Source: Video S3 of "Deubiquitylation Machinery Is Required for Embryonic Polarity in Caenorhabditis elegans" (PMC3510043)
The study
The authors use mutants and RNA interference (RNAi) to ask whether putative deubiquitylating enzymes (which remove ubiquitin from proteins), including MATH-33 and USP-47, play a part in polarity of the one-cell C. elegans embryo. Live tubulin imaging is used to follow the centrosome.

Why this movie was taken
It is the wild-type control for movies of embryos lacking these enzymes. The embryo expresses TBB-2::GFP (beta-tubulin fused to GFP), which labels microtubules and is used to detect centrosomes. Single greyscale panel; part of a neighbouring object is visible at the top. The caption says time-lapse of confocal stacks; the methods also describe wide-field imaging, so the microscope is unsure. Embryos were generally imaged at about 15-16 °C and refocused at least every 50 s; the exact frame interval, total time and scale are not given. No clock or scale bar is seen in the first and last frames. The first frame is saturated, so brightness may not be comparable between frames.

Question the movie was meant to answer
In a control one-cell embryo, where is the centrosome relative to the cell cortex and the male pronucleus when it is first detectable, and does its position change over time?

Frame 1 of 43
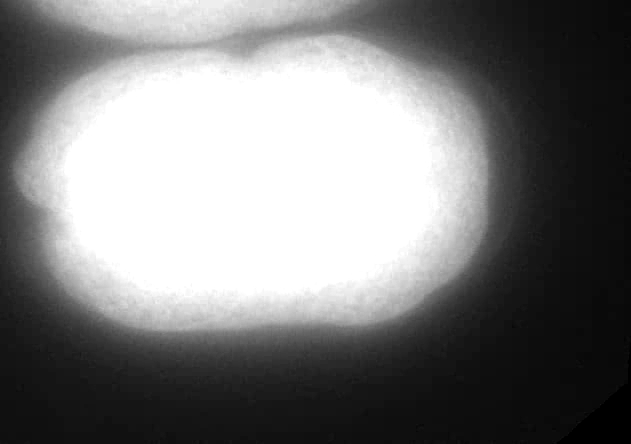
The one-cell C. elegans embryo is a freshly fertilised egg about to choose its head-to-tail axis. The sperm brings in a pronucleus and a pair of centrioles, while the oocyte supplies most of the cytoplasm, including a large pool of tubulin. From other work, the centrioles recruit pericentriolar material, become centrosomes and nucleate microtubules. A cue from the centrosomes near the cortex quiets actomyosin contraction locally, so cortical flow carries anterior PAR proteins away and PAR-2 occupies the future posterior. Centrosome-cortex distance could therefore influence when and where polarity begins, and this control sets the normal course against which embryos lacking MATH-33 or USP-47 can be compared. TBB-2::GFP marks a centrosome only once its microtubules stand out above free tubulin.

Here the embryo is a single undivided-looking cell filled with tubulin, but saturation of its interior hides any centrosome, and any pronuclei, so their absence cannot be inferred. Its surface is uneven, with a shallow notch along one side and a bulge at one end. These probably reflect the actomyosin contractions that ruffle the cortex around polarity onset, though one still frame cannot show contraction. The stage and the posterior end remain undetermined.

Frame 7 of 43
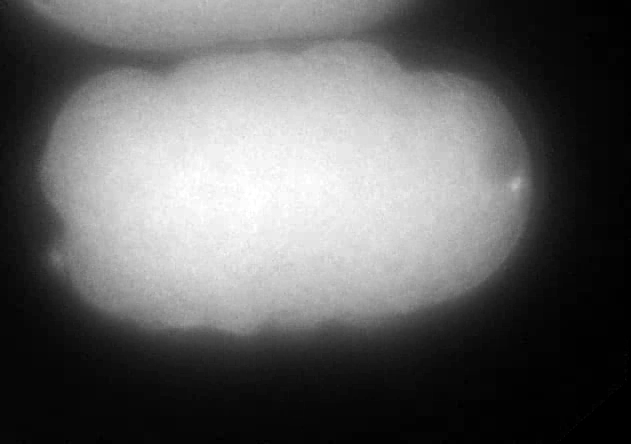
The sperm-derived centrosomes have now gathered enough microtubules to stand out from the free tubulin. A compact TBB-2::GFP focus first becomes detectable in frame 6, just beneath the cortex at one pole, only about 2% of the embryo's length from it. It is still there in frame 7, slightly elongated, perhaps because two centrosomes are unresolved, and just as close to the cortex; most of its apparent movement is a shift of the whole field, since the neighbour and the opposite pole move the same way. Earlier absence could reflect weak nucleation, background tubulin or focus.

A faint tubulin-poor patch lies right beside the focus from frame 6 and is easier to see in frame 7. It is probably the male pronucleus, so the centrosome appears next to both the cortex and the pronucleus.

The cortex is actively contracting: its furrows and bulges keep changing position, supporting the earlier inference. The shoulder of the pole near the focus is indented in frame 4, flattened in frame 5 and smoothly rounded by frame 6, while furrows persist elsewhere. This fits local relaxation of actomyosin by a centrosomal cue and makes this the probable posterior, although PAR proteins are not labelled. The small bright body at the opposite end may be a polar body.

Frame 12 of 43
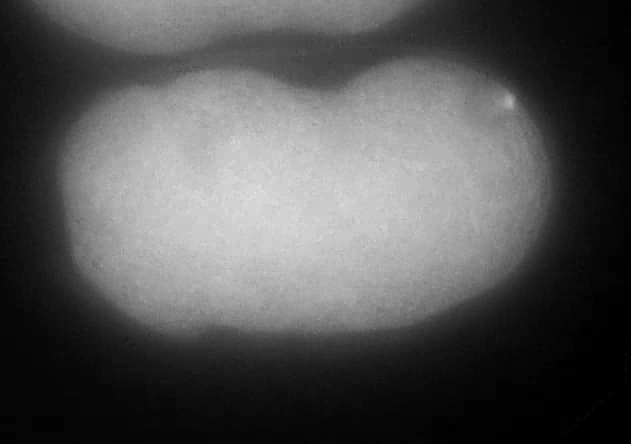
The centrosome slides along the posterior cortex while staying close beneath it, still within about 2% of the embryo's length. Its TBB-2::GFP focus moves from the pole tip onto one flank, mostly by frame 10. Cortical or cytoplasmic flow could carry it. Rotation of the embryo in the image plane is less likely, because its long axis does not turn and the probable polar body at the opposite end stays in place through frame 9. The focus dims in frames 9 and 11 but is bright in 10 and 12, so this probably reflects focal depth rather than microtubule loss.

The tubulin-poor patch travels with the focus and now lies on its inner side. This is probably the male pronucleus, which excludes tubulin, placing the centrosome between it and the cortex, where a polarity cue would have a short path. Their joint movement supports a physical link between the two. A fainter patch in the opposite half, from frame 11, may be the female pronucleus.

The posterior cortex stays rounded while furrows elsewhere remodel, consistent with local relaxation. One mid-embryo indentation, shallower in frames 10–11, deepens by frame 12; it could be an early pseudocleavage furrow or another transient ruffle.

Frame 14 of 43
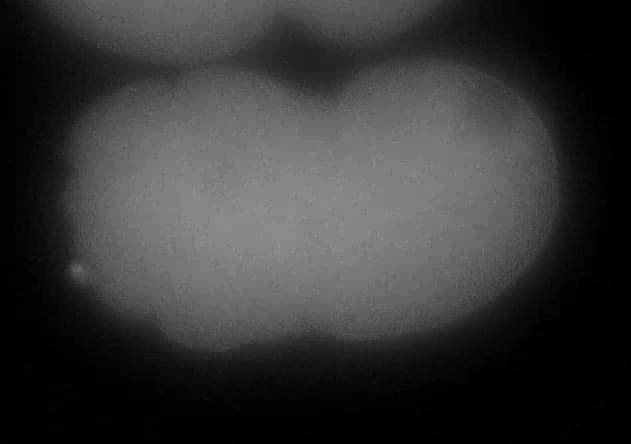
The embryo is now dividing its cortex into two mechanical domains. The probable posterior stays smooth and rounded, while the other half keeps ruffling. The mid-embryo indentation deepens and by frame 14 is matched by a shallower one on the opposite side. That pairing makes an early pseudocleavage furrow more likely than a random ruffle. In other work, this furrow forms where the contractile anterior cortex meets the relaxed posterior (PMC6053242), though neither myosin nor PAR proteins are labelled here.

The centrosome's compact TBB-2::GFP focus is lost in frames 13 and 14, leaving at most a faint haze, but the probable male pronucleus remains beside the same posterior flank as a tubulin-poor patch. The small body at the opposite end reappears over the same frames, so a change in focal plane probably hides the centrosome; its distance from the cortex cannot be judged here. That body's place at the surface fits a polar body, which usually marks the future anterior. The embryo loses about a third of its brightness in these two frames, but its neighbour dims almost as much, so this is most likely a change in illumination or display rather than tubulin loss.

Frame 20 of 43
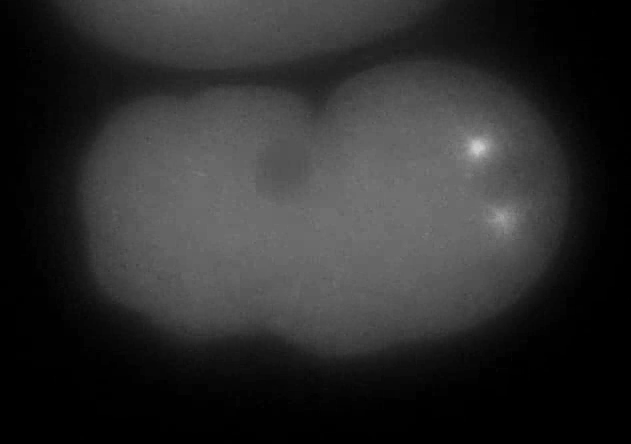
The embryo's centrosome pair has separated and is moving off the posterior cortex. TBB-2::GFP reappears in frame 15 as an elongated focus against the posterior flank, outside the probable male pronucleus, and fades as it shifts toward the pole tip by frame 17. Frame 18 shows two asters well inside the cortex. A refocus there (the probable polar body vanishes) means the apparent jump inward is not all real movement. Over frames 18–20, though, the asters spread slightly further apart and inward, so separation and detachment are genuine but gradual. A faint tubulin-poor zone between and behind them suggests they now flank the male pronucleus. In other work, dynein at the nuclear envelope and cortical flow drive this separation. Their brightness fits centrosome maturation, though better focus contributes.

The indentations deepen opposite one another by frame 17, strengthening the pseudocleavage reading. The probable female pronucleus, a round tubulin-free area, lies beside this furrow, still far from the asters.

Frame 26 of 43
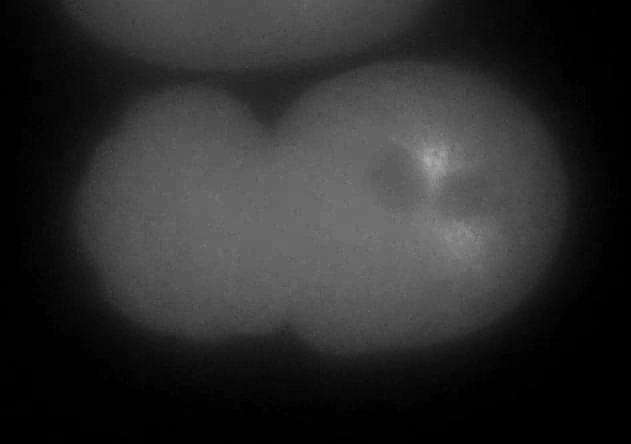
The female pronucleus is crossing the embryo to join the male pronucleus at the posterior. It leaves the furrow slowly, moves fastest over frames 22–24 as it nears the asters, then slows and by frame 26 lies against one of them. The male pronucleus is now clearer as a tubulin-poor area on the posterior side, with a thin wedge of TBB-2::GFP between the two. This approach supports both pronuclear identities. The same slow-then-fast approach is described in other control embryos (PMC5838244). In other work, dynein on the female pronucleus walks along aster microtubules toward the centrosomes (PMC5552355), which would explain the faster run once it is captured; individual tracks are not resolved here.

The centrosomes move further from the posterior cortex until about frame 24, when they lie nearly a quarter of the embryo's length from it, still flanking the male pronucleus, then nearly stop. Their asters become broader and more diffuse, from microtubule growth, defocus or both.

The pseudocleavage furrow persists, wider on one side and shifted anteriorly, while the anterior cortex is smoother by frame 26, which may be only a lull between ruffles.

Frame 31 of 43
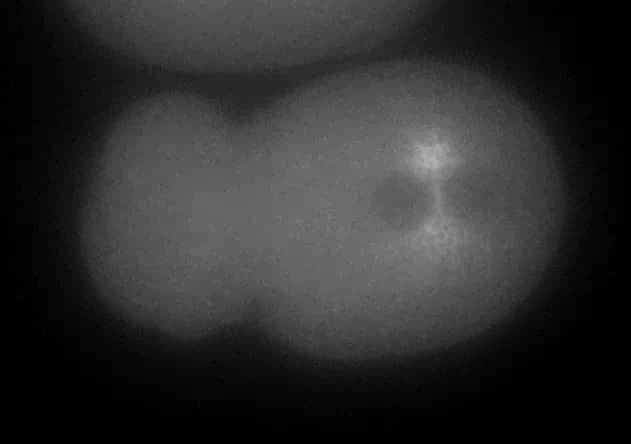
The two pronuclei have now met, and the centrosomes are settling on either side of the junction. The female pronucleus slides from beside one aster into the space between both, mostly by frame 29. The other aster shifts anteriorly, most clearly by frame 27, so the pair lines up across the embryo's long axis. Dynein pulling the female pronucleus toward both asters would balance it between them, though this is a guess here. TBB-2::GFP bridges the gap between the pronuclei from frame 27 and stands out most as a narrow bar in frames 30–31, probably microtubules from both asters squeezed between two still-intact envelopes; it is not yet a spindle.

The centrosomes remain well away from the posterior cortex, about a quarter of the embryo's length, with little further inward movement. In other work the whole complex next centres and rotates onto the long axis (PMC5552355), but neither is evident yet.

The pseudocleavage furrow keeps shifting anteriorly and opens wider on one side. Fresh anterior bulges in frames 28–29 show that the anterior cortex is still contracting.

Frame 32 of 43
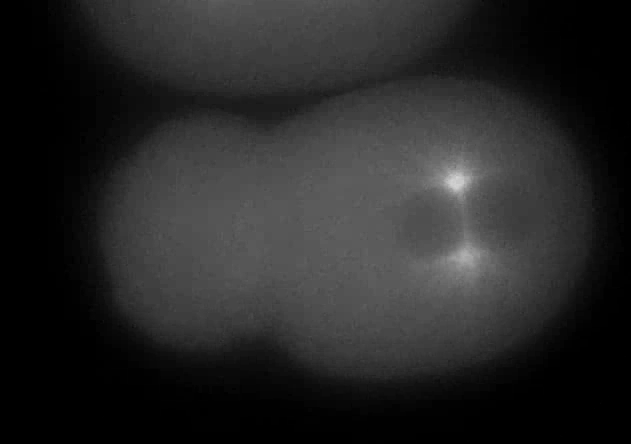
The pronuclear complex is holding its position: the centrosomes stay on either side of the junction between the two pronuclei, with almost the same spacing and distance from the posterior cortex. The embryo and its neighbour shift together, so that displacement is not centration, and the pair still lies across the long axis, without rotation.

Both asters now resolve into compact TBB-2::GFP centres with short radiating microtubule bundles, brighter at one centrosome than the other. Such a change in one frame, with the whole embryo displaced, is probably mostly refocusing, so defocus contributed to the broad asters noted earlier; real maturation cannot be excluded. The microtubule bar between the pronuclei stays narrow but stands out less, which the new focal plane could also explain, and both pronuclei still exclude tubulin. This fits intact envelopes and a stage before spindle assembly.

The pseudocleavage furrow becomes shallower on one side but remains open on the other. This may be the start of its regression as cortical contractility falls, though the new focal plane could also flatten its outline.

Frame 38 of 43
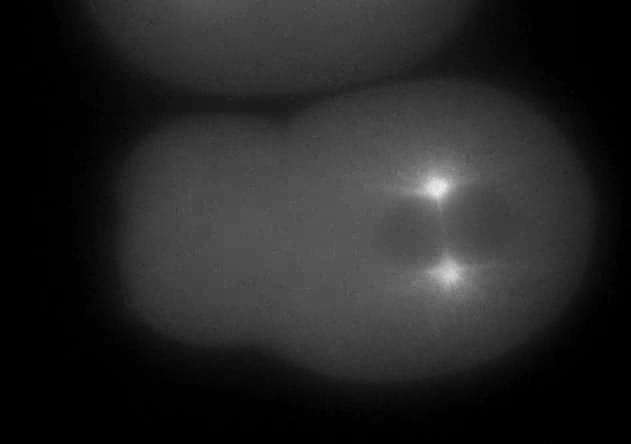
The pronuclear complex has begun to centre. Both centrosomes and the two pronuclei move anteriorly together, slowly from about frame 35 and furthest by frame 38, while the posterior cortex stays almost still, so the centrosome-cortex distance truly increases. In other work, dynein in the cytoplasm and at the cortex pulls on astral microtubules to centre the complex; the force itself is not visible here. The pair remains across the long axis, without clear rotation.

The centrosomes also spread slightly apart, mostly by frame 35. The weaker aster brightens to nearly match its partner, which fits continuing maturation, although focus may contribute. TBB-2::GFP remains a thin line between two tubulin-poor pronuclei, so there is still no sign of envelope breakdown or a spindle.

The pseudocleavage furrow is regressing: its deeper side flattens from frame 34 into a shallow curve, and the anterior cortex becomes smooth by frames 36–38. The persistence of this trend supports falling actomyosin contractility over refocusing alone, though a shallow opposite notch remains.

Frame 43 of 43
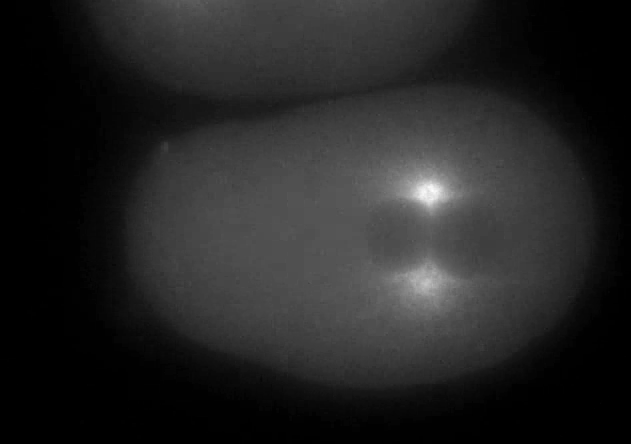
The embryo is completing pseudocleavage regression while its pronuclear complex continues to centre slowly. The furrow stays shallow on both sides through frame 40, then relaxes from frame 41, leaving a nearly smooth oval by frame 43; cortical contractility is probably falling as polarity moves from establishment to maintenance, although no polarity or myosin marker is present.

Both centrosomes edge anteriorly, and the pair ends nearly a third of the embryo's length from the posterior cortex, still short of the centre. The dimmer one moves further, catching up with its partner by frame 41, so unequal pulling on the asters is possible. This small turn sets the pair squarely across the long axis; it is not the large rotation that normally aligns the spindle. Both pronuclei still exclude TBB-2::GFP, so no spindle is evident. The dimmer aster's broadening in frames 39–40 probably reflects focus.

In this control, then, the centrosome is first detected close beneath the posterior cortex and beside the probable male pronucleus, then lies between the two, and ends well inside the embryo between two pronuclei.

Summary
The one-cell embryo uses its sperm-derived centrosomes first near the cortex, where other work places the polarity cue, and later to gather and centre the pronuclei. No clock is shown, so times are frame numbers. The cortex ruffles early, and a TBB-2::GFP focus appears beneath one pole at frame 6. That pole has rounded by frame 6 and stays smooth while the rest of the cortex contracts, which fits a relaxed posterior, although PAR proteins are unlabelled. The focus slides along the posterior cortex to frame 12 together with a tubulin-poor patch, the probable male pronucleus, and two separated asters lie inside the embryo by frame 18. The female pronucleus travels posteriorly, fastest in frames 22–24, and settles against the male pronucleus between the asters by about frame 29, probably drawn by dynein along astral microtubules. A pseudocleavage furrow deepens from frames 12–17, shifts anteriorly, and regresses mainly after frame 34. The pronuclear complex centres slowly from about frame 35. By frame 43 both pronuclei still exclude tubulin, the centrosomes lie across the long axis, and no spindle has formed.

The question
The movie largely answers it for one embryo. In this control, the centrosome is first detected at frame 6 almost against the posterior cortex, about 2% of the embryo's length from it. A faint tubulin-poor patch, the probable male pronucleus, already lies beside it in frames 6–7, and by frames 10–12 the centrosome sits between this patch and the cortex. So it appears close to both. Its position does change: it slides along the cortex (frames 7–12), moves inward as a separated pair flanking the male pronucleus (18–24) to nearly a quarter of the embryo's length from the posterior end, then moves anteriorly with both pronuclei (35–43) to nearly a third. Saturation hides any earlier centrosome in frame 1, loss of focus hides it in frames 13–14, and refocusing exaggerates the jump at frame 18. Without scale or interval, absolute distances and speeds cannot be given, the pronucleus is unlabelled, and one embryo shows no variability.

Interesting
First, the centrosomes nearly stop moving inward between about frames 24 and 34, then centre once the pronuclei have met and as the furrow regresses. Falling contractility or maturing asters might release centration. The pause is fairly secure, its cause speculative. Changing myosin activity or dynein separately, with fixed-plane imaging, would test this.

Second, the two asters differ in brightness, and the dimmer one moves further anteriorly in frames 39–41. The centrosomes might mature or be pulled unequally, but focus could explain the brightness, so confidence is low. Full z-stacks with a pericentriolar marker and laser cutting of individual asters would help.

Third, the pseudocleavage furrow moves anteriorly and is deeper on one side before regressing. On one side it goes from about mid-embryo at frame 18 to about a third of the length from the anterior end at frame 31, measured against the embryo's own ends, so drift does not explain it. In other work the furrow moves with the edge of the actomyosin cap (PMC6053242), so it may track a shifting boundary between contractile and relaxed cortex; that link is a guess here. Imaging myosin and PAR-2 together would show whether furrow and boundary move together.

